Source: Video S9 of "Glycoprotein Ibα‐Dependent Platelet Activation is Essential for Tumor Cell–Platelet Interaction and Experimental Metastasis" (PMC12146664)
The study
The authors inject B16F10 mouse melanoma cells into the veins of mice and test how the platelet receptor GPIbα, its cytoplasmic tail and the kinase PKCα affect platelet activation, contact between platelets and tumour cells, and lung metastasis.

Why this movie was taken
It is the pkcα-/- (PKCα knockout) half of a pair with a wild-type mouse (Video S8). It shows the lung of a live mouse by spinning disk intravital microscopy, 6 hours after injection. Red is the platelet (thrombus) signal; green is taken to be the B16F10 cells, as GFP-B16F10 cells are used in the study, but the colour is not stated for this movie. The faint purple-grey background is not explained. Single panel; the printed clock runs from 0 to about 4 min 57 s. Scale bar 10 µm.

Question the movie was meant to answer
In a mouse lacking PKCα, how much platelet signal is found with tumour cells in the lung at this stage, and does it change during filming?

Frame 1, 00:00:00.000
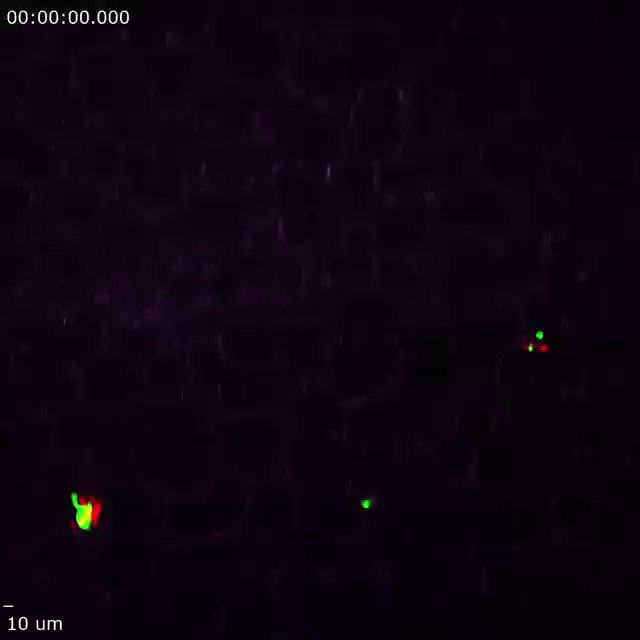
Six hours after injection, a few melanoma cells are lodged in the lung of this living mouse, and the largest still carries a partial coat of platelets. The lung's capillaries, narrower than a B16F10 cell, form a mesh around the air sacs; the faint net around dark rounded spaces probably marks those alveolar walls. In other work, tumour cells activate platelets through thrombin and direct contact, and the bound platelets shield them from shear and NK cells and help them leave the vessel [PMC7179249]. PKCα is needed for platelet granule secretion and the aggregation that depends on it [PMC2533697], so its loss could leave aggregates smaller or less stable. This film probes how much platelet material remains and whether it changes.

The large cell, presumed melanoma from its GFP, has a body a little under 20 µm across and one slender extension, perhaps moulded by a capillary or actively protruded. Platelet signal lies mainly along one flank and beside the extension's base, with a weaker patch opposite; overlap over the body could mean platelets above or below it. Far away, a tiny GFP-positive speck carries overlapping platelet signal, and a second platelet deposit lies about 14 µm from both it and a rounder GFP-positive body, while another small body has none. These may be fragments or cells partly out of plane. PKCα loss therefore has not abolished association, but judging any reduction needs the wild-type movie.

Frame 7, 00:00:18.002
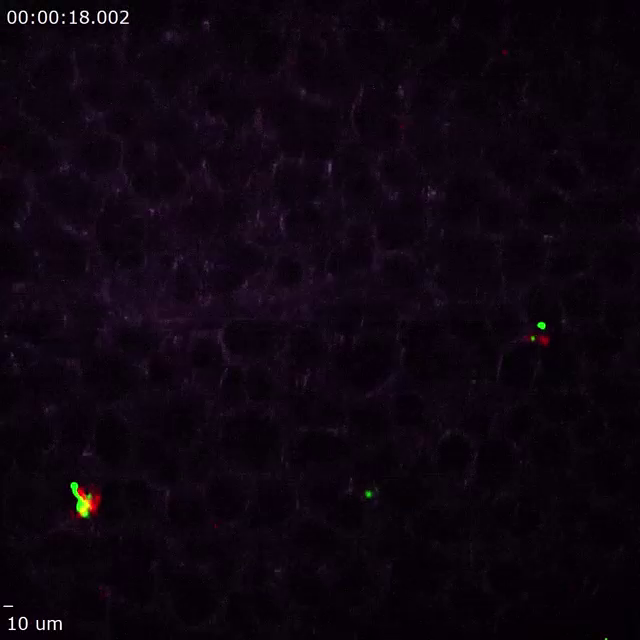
The melanoma cell and its platelets stay lodged together while the living lung moves around them. The large cell and the distant small GFP-positive bodies shift back and forth together by roughly 10–12 µm, which fits breathing or heartbeat carrying the tissue, not cells crawling or flowing through capillaries. The platelet deposit travels with its tumour cell and keeps to the same flank and the base of the extension, so this PKCα-deficient aggregate withstands the motion, at least over 18 seconds.

The cell's broad body persists to 15 seconds, then by 18 seconds it has a narrower waist, and the platelets along the flank have lost about a quarter of their signal. The strip beside the extension holds, while tumour GFP falls by about a fifth and the nearest distant body also dims. Tumour and platelets losing signal together within three seconds makes a different optical section likelier than retraction or shedding, although loss of part of the flank deposit cannot be excluded from this frame. The new section shows platelets overlapping the body and running beside the extension, supporting a patchy coat wrapped around the cell in depth. No platelet recruitment is evident.

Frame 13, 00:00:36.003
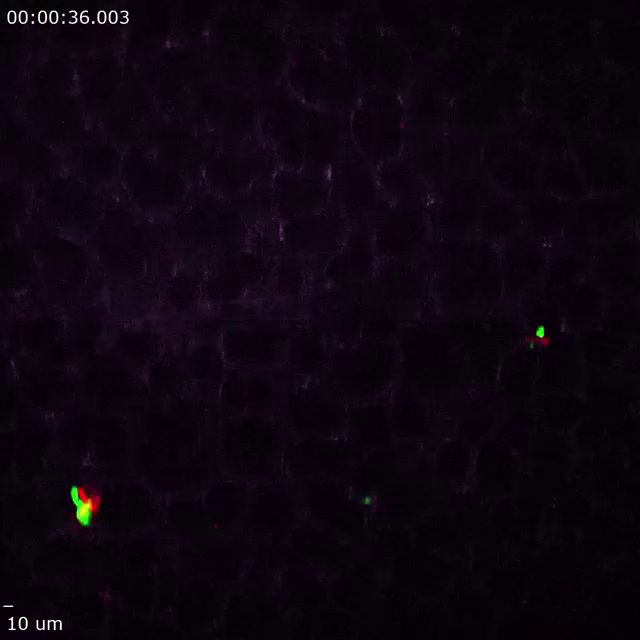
The platelet aggregate remains attached to the arrested melanoma cell through another 18 seconds of lung motion, with no further growth or loss. Platelets still occupy the same two places, a strip beside the extension and a mass along the adjoining flank, now more clearly separated. The weak patch on the opposite side has faded, but probably only because the tissue is moving or it lies at another depth.

The broad body seen in the first 15 seconds has not come back, and the flank platelets stay at their lower level. Over the same interval the nearest distant GFP-positive body falls to about half its starting brightness, and the tiny far speck and the platelet signal on it dim as well. Such parallel fading across several hundred micrometres fits a lasting change in the depth being viewed better than platelets leaving every site at once.

The melanoma cell kept its knobbed extension until 33 seconds, then at 36 seconds its extension and body look thicker and longer. The rounder distant body is stretched along the same axis in that frame, so tissue motion during exposure explains this better than crawling or reshaping, which would normally take minutes. Single platelets flowing past could be missed at three-second sampling, so slow exchange within the aggregate remains possible.

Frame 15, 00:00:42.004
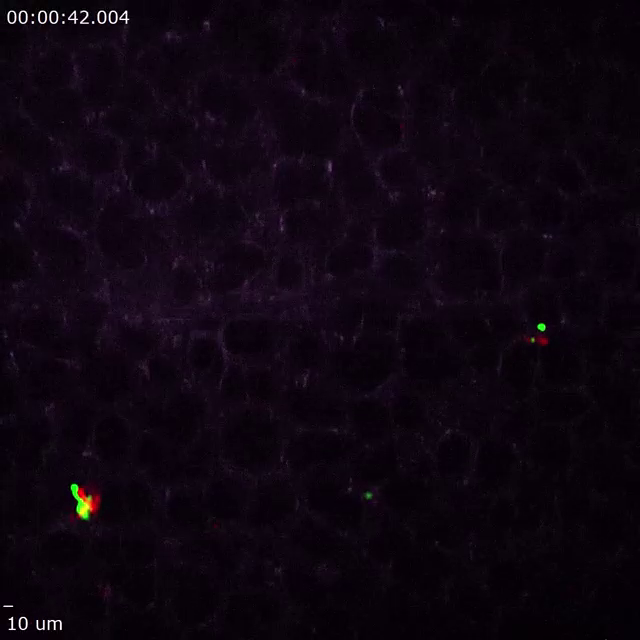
The melanoma cell and its PKCα-deficient platelets stay together, and what changes over these six seconds is mostly how much the lung is moving. By 39 seconds the cell has regained its narrow, knobbed extension, and it keeps it at 42 seconds, while the rounder distant body loses its stretch at the same time. The weak platelet patch on the opposite flank also returns, which supports the earlier reading that it had not detached. Fresh platelet capture could restore signal too, but would not explain the simultaneous return of the cell's earlier shape.

A small GFP-positive lobe reaches into the main platelet mass, and signal overlap on the body is broader, so platelets probably lie against a folded or branched tumour surface. Whether the lobe is a protrusion or a shed fragment cannot be told. At the distant site, the platelet deposit lies between the now-rounded GFP-positive body and a smaller GFP-positive speck, its centre roughly 15 µm from the body and 11 µm from the speck, so it may not be attached to either. No net platelet gain or loss is evident.

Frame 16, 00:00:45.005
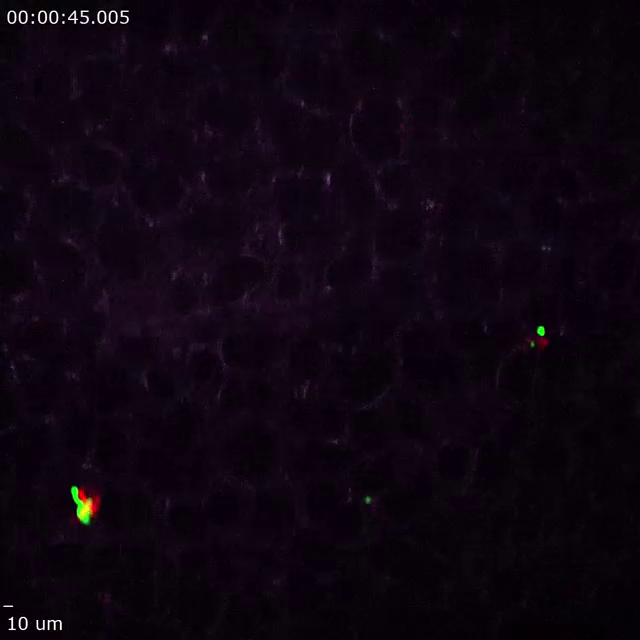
The melanoma cell stays arrested with its platelets attached, and over these three seconds the lung again carries it along. The large cell and the distant GFP-positive bodies shift together by about 4 µm. The extension loses its knob and the body fills out while the rounder distant body stretches along the same axis, so motion during exposure explains the change better than crawling.

The small GFP-positive lobe now looks broader and joins the body through a zone of overlapping platelet signal. This favours a protrusion or fold of the same cell over a shed fragment, although blur, or two objects overlapping in depth, could also join them. Platelets flank this lobe on both sides, as if packed into the recesses of an irregular tumour surface. The strip beside the extension and the flank mass persist, while the weak opposite patch is dimmer but still present. The PKCα-deficient aggregate therefore shows no clear net growth or shedding.

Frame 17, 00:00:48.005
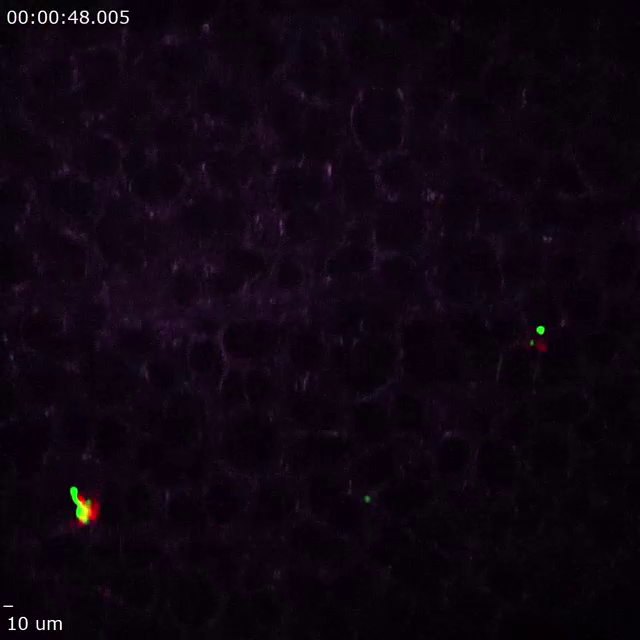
The melanoma cell remains arrested with its PKCα-deficient platelets, and the new arrangement probably reflects lung motion, not platelets moving over the tumour. The strip beside the extension, the flank mass and the weak opposite patch all sit about 6 µm closer to the body's blunt end. The distant platelet deposit shifts by the same amount relative to its GFP-positive neighbours. Platelets migrating or being recaptured would be unlikely to do this together at two sites some 500 µm apart in three seconds. If the two markers were exposed one after the other, tissue motion between exposures could cause the offset. Signal overlap is therefore weaker evidence for platelets covering the body than my earlier notes implied.

The knobbed extension is back, another reversible change. The small lobe is dimmer and less clearly joined to the body, so whether it is a protrusion or a fragment is open again. The fainter distant deposit does not establish platelet loss.

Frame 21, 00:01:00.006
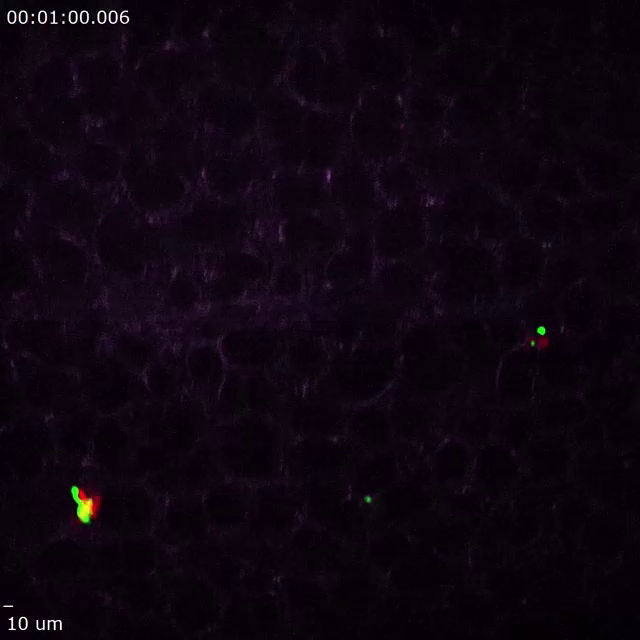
The melanoma cell and its PKCα-deficient platelets end the first minute still lodged together, with no net platelet gain or loss since 48 seconds. The displacement seen at 48 seconds has reversed: the platelet strip beside the extension and the distant deposit have both moved back by 5–6 µm relative to their GFP-positive neighbours, after swinging to and fro in between. Reversal of similar size at two separate sites supports lung motion, perhaps between exposures of the two markers, over platelets crawling on the tumour surface.

With that offset reduced, platelet signal still overlaps much of the tumour body, so platelets probably do lie above or below it, making my caution at 48 seconds somewhat too strong. The small lobe has alternated between separate and joined, and is now broad and continuous with the body, again favouring a fold or protrusion of the same cell. The flank platelets look narrower, but the total platelet signal around the cell is no lower than in the preceding frames, so shedding is not shown.

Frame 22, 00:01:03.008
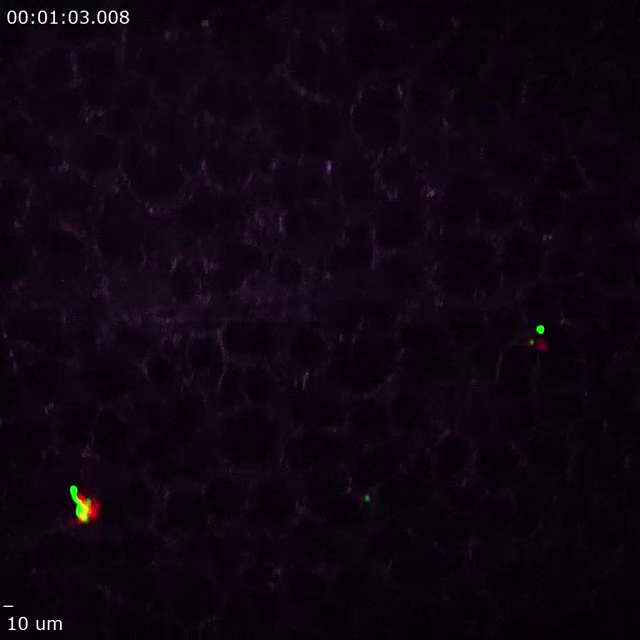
The flank platelets that looked narrow three seconds ago are broad again, and the weak patch near the tumour cell's blunt end has returned, yet the total platelet signal around the cell has not risen. The earlier narrowing was therefore a change of appearance rather than loss from the PKCα-deficient aggregate, and this frame shows no capture of new platelets.

The platelet signal at both sites has again slipped by about 5 µm toward the blunt end relative to the GFP-positive bodies, which themselves moved only 1–2 µm. This nearly repeats the 48-second offset, as lung motion between marker exposures would, and it probably also changes how the flank deposit looks. The melanoma cell keeps its knobbed extension, while its body looks narrower and the small lobe is dimmer but still touches it. These changes match the earlier reversible ones, so neither crawling nor retraction is shown, and the tumour cell and its platelets remain lodged together.

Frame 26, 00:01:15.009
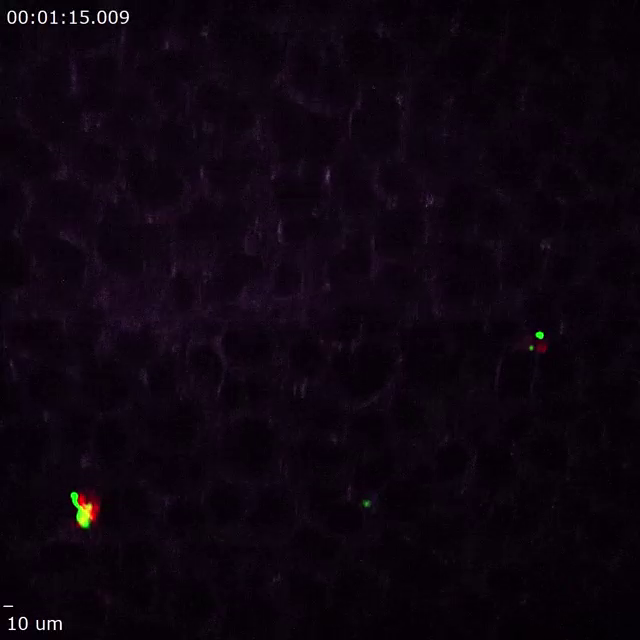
The melanoma cell and its PKCα-deficient platelets stay lodged together for another 12 seconds, with no sustained platelet gain or loss. The tumour cell keeps its knobbed extension throughout while moving back and forth with the distant GFP-positive bodies, ending about 7 µm from where it began. The knob is therefore probably a real part of its shape, perhaps a tip held in a capillary, although active protrusion is not excluded.

Platelet signal at both sites lags this movement and ends roughly 4 µm nearer the extension's tip relative to the GFP-positive cells, undoing the 63-second offset as lung motion between marker exposures would. The small lobe is again continuous with the body and overlapped by platelets, supporting a fold or protrusion. The flank deposit looks thinner and the weak opposite patch dimmer, both within their earlier variation. Faint platelet-marker specks appear briefly elsewhere, possibly circulating platelets or noise, but none visibly joins the aggregate.

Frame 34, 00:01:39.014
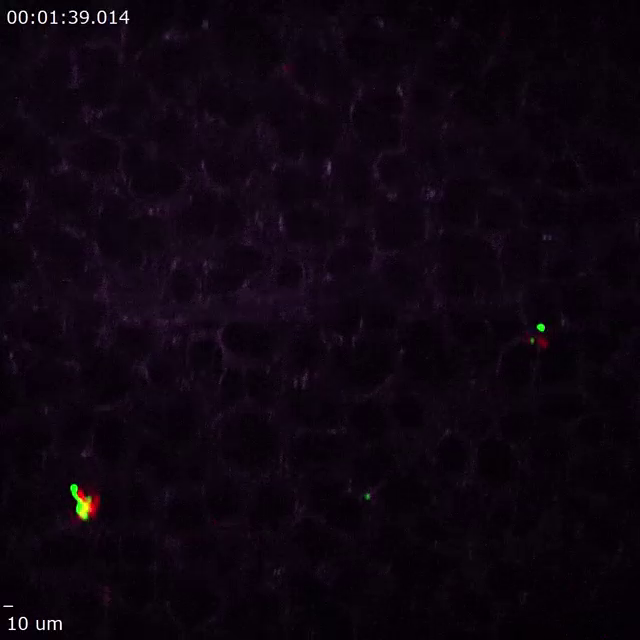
The melanoma cell and its PKCα-deficient platelets stay lodged together for another 24 seconds, with no sustained platelet gain or loss. The large cell and both distant GFP-positive bodies end about 8 µm from where they were, after reversing direction several times on the way, as expected of tissue carried by lung motion. Platelet signal lags by only about 3 µm at both sites.

The knob disappears and returns during this interval. At 96 seconds the large cell looks longer and fuller while the most distant body is stretched along the same axis. As at 36 and 45 seconds, this shared stretching points to movement during exposure rather than remodelling.

The flank platelets look broader and more continuous, and the weak opposite patch persists, all within earlier variation. Far from the tumour cells, a faint platelet speck appears at about the same place at 87 and 99 seconds; it may be a platelet or tiny aggregate held in a capillary, though noise is possible.

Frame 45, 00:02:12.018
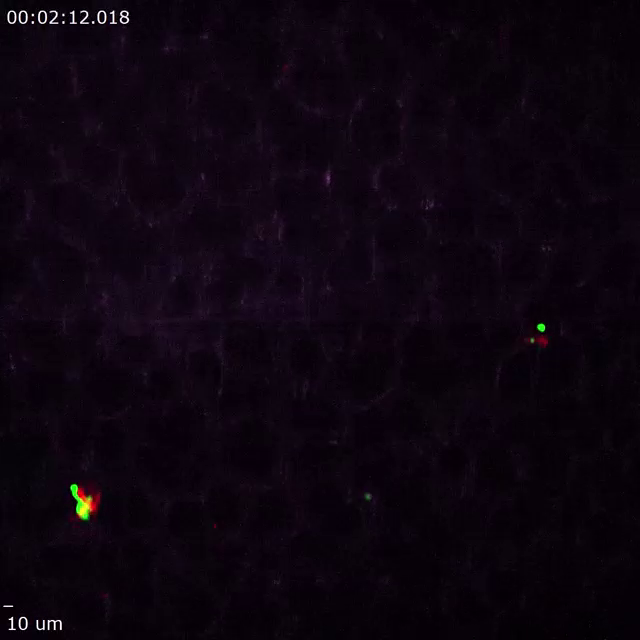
The melanoma cell and its PKCα-deficient platelets stay lodged together for another 33 seconds, with no sustained platelet gain or loss. The tumour cell keeps its knobbed extension while the lung carries it back and forth by several micrometres, returning it almost to its starting place, so it shows no net crawling.

The flank platelets now look patchier, with a fainter outer rim, and the strip beside the extension runs almost unbroken to the small lobe. The alveolar net and the nearest distant GFP-positive body have blurred or dimmed too, so a depth change explains this better than shedding.

About 140 µm from the large tumour cell, a faint platelet speck recurs throughout, shifting with the tissue; another, near an air space, is visible for about 9 seconds and shifts in step with it. This argues against noise and favours single platelets or tiny aggregates held in capillaries away from visible tumour cells. None visibly joins the tumour-bound deposit.

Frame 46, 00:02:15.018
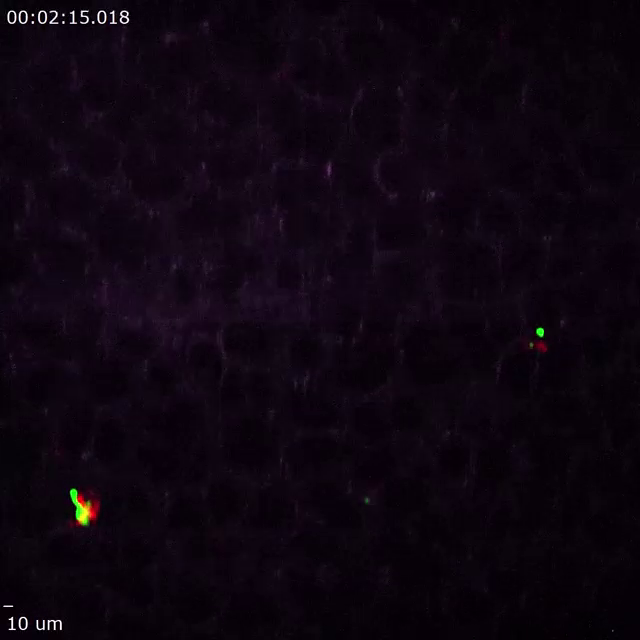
The melanoma cell and its PKCα-deficient platelets stay lodged together, while the lung carries the large cell and both distant GFP-positive bodies about 5 µm in the same direction within three seconds. Platelet signal moves with them at both sites, with little new offset between the markers. The flank platelets, patchy at 132 seconds, again form a broad, more continuous band, so that patchiness was probably a matter of depth rather than shedding. The extension's knob is less distinct and the small lobe dimmer, both within their earlier reversible range.

The platelet speck about 140 µm from the large cell is no longer visible, so it was not continuously detectable, as I implied earlier. It may have left focus, since the nearest distant GFP-positive body has dimmed and an alveolar border has become clearer at the same time. Release into the flow is also possible, and its return near the same place would favour a held platelet.

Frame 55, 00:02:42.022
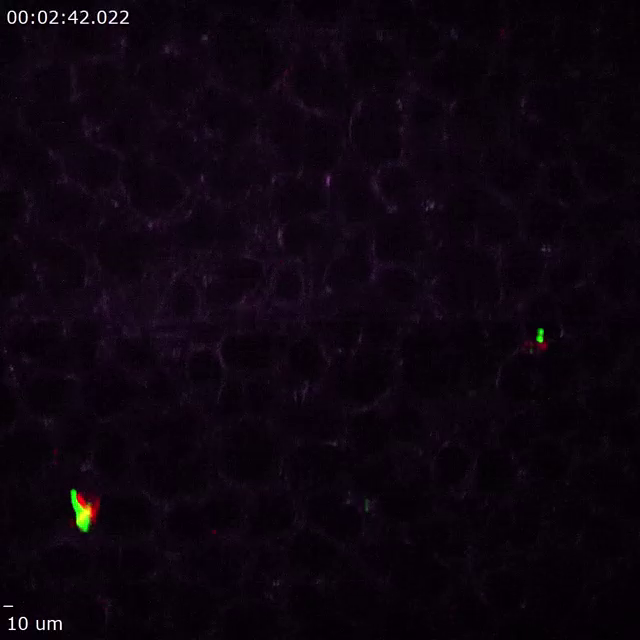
The melanoma cell and its PKCα-deficient platelets remain lodged together for another 27 seconds, with no sustained gain or loss in the deposit. The knobbed extension persists to 159 seconds, but at 162 seconds the knob is gone and the body is longer. Both distant GFP-positive bodies elongate along the same axis, the nearer one fading and the farther one becoming two-lobed. Tissue motion during exposure explains this better than simultaneous protrusion or division.

The platelet speck about 140 µm away returns near its old place at 138 seconds, then is intermittently visible through 162 seconds. This favours a platelet or tiny aggregate held in a capillary and drifting through focus, over release. Another faint platelet deposit, about 65–70 µm from the large cell, becomes distinct at 147 seconds and stays to 162. Nothing was detectable there in the first two minutes, and only a faint haze from about 120 seconds, so it may be a fresh capture or may have drifted slowly into focus. Neither visibly joins the tumour-bound platelets.

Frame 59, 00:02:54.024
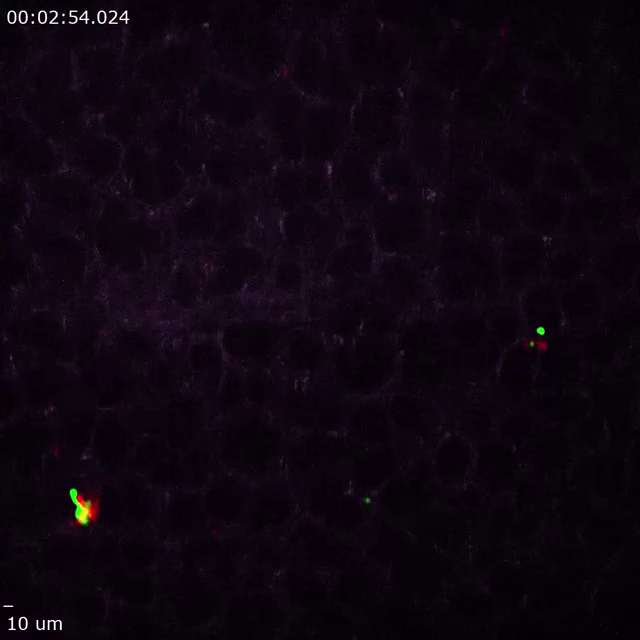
The melanoma cell and its PKCα-deficient platelets remain lodged together for another 12 seconds, with no clear net gain or loss. The tumour cell's extension narrows again within three seconds, and its knob is distinct by 171 seconds. The farther GFP-positive body, two-lobed at 162 seconds, is single though still slightly stretched at 165 and round by 171, and the nearer one becomes compact too. This shared recovery supports tissue motion during exposure over protrusion or division.

Platelets still line the extension and flank, and the small lobe is again broad and joined to the body. The outer flank looks fainter while platelet signal near the blunt end is more spread out, both within earlier variation.

The platelet deposit about 65 µm away is not evident at its usual place at 165 seconds, when a faint speck appears elsewhere, but is back from 168 seconds. A held deposit drifting through focus remains likeliest; the brief speck could be a passing platelet or noise.

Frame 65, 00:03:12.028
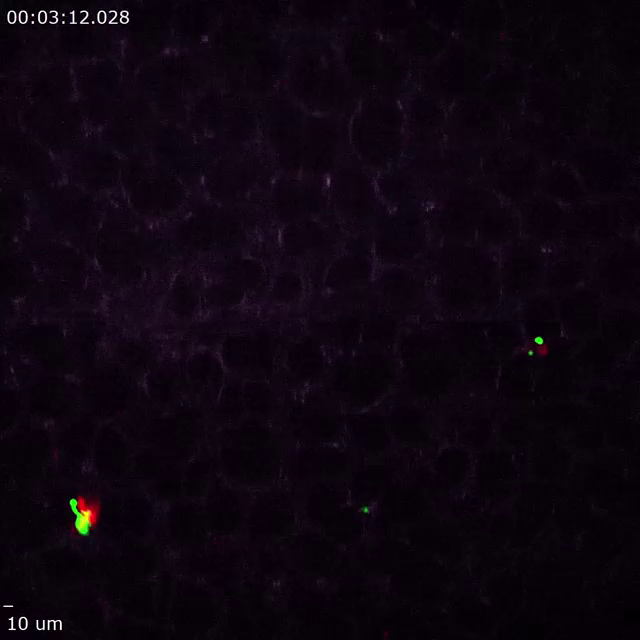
The melanoma cell and its PKCα-deficient platelets stay lodged together for another 18 seconds, with no sustained platelet gain or loss. The tumour cell and both distant GFP-positive bodies shift back and forth together three times, ending about 11 µm from where they began, as expected of tissue carried by breathing.

Platelet signal lags this movement by roughly 5–6 µm at both sites, so the strip now appears beside the extension's knob. A larger offset, about 9 µm, appears at 177 seconds with the same direction of tissue movement, and reverses as the tissue returns. Motion between marker exposures therefore remains likelier than platelets spreading toward the tip.

The small lobe now joins the body as a distinct branch and keeps its place relative to the knob, strengthening the case for a fold or protrusion of the same cell. The deposit about 65 µm away persists, though fainter, as does the dim patch near the blunt end.

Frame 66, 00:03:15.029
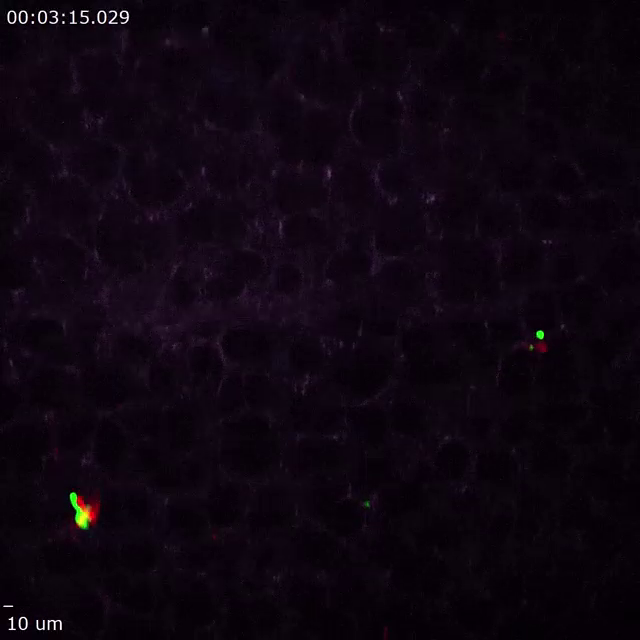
The melanoma cell and its PKCα-deficient platelets stay lodged together, and the lung carries the tumour cell and both distant GFP-positive bodies about 6 µm in the direction of the extension's tip within three seconds. Platelet signal at both sites moves only about 2 µm or less, so the strip again lies beside the extension's shaft, below its end. The offset seen three seconds ago has thus largely reversed, which fits motion between marker exposures and argues against platelets having spread toward the tip.

The knob has blended into a club-shaped extension, and the small lobe is dimmer and less distinct as a branch. The outer flank platelets look fainter, while the patch near the blunt end persists, so shedding is not shown.

The platelet deposit about 65 µm away is dimmer but still in place. The speck about 140 µm away has become broader and clearer within several micrometres of its earlier position, as expected if a held platelet or tiny aggregate drifts into focus, though local capture is possible.

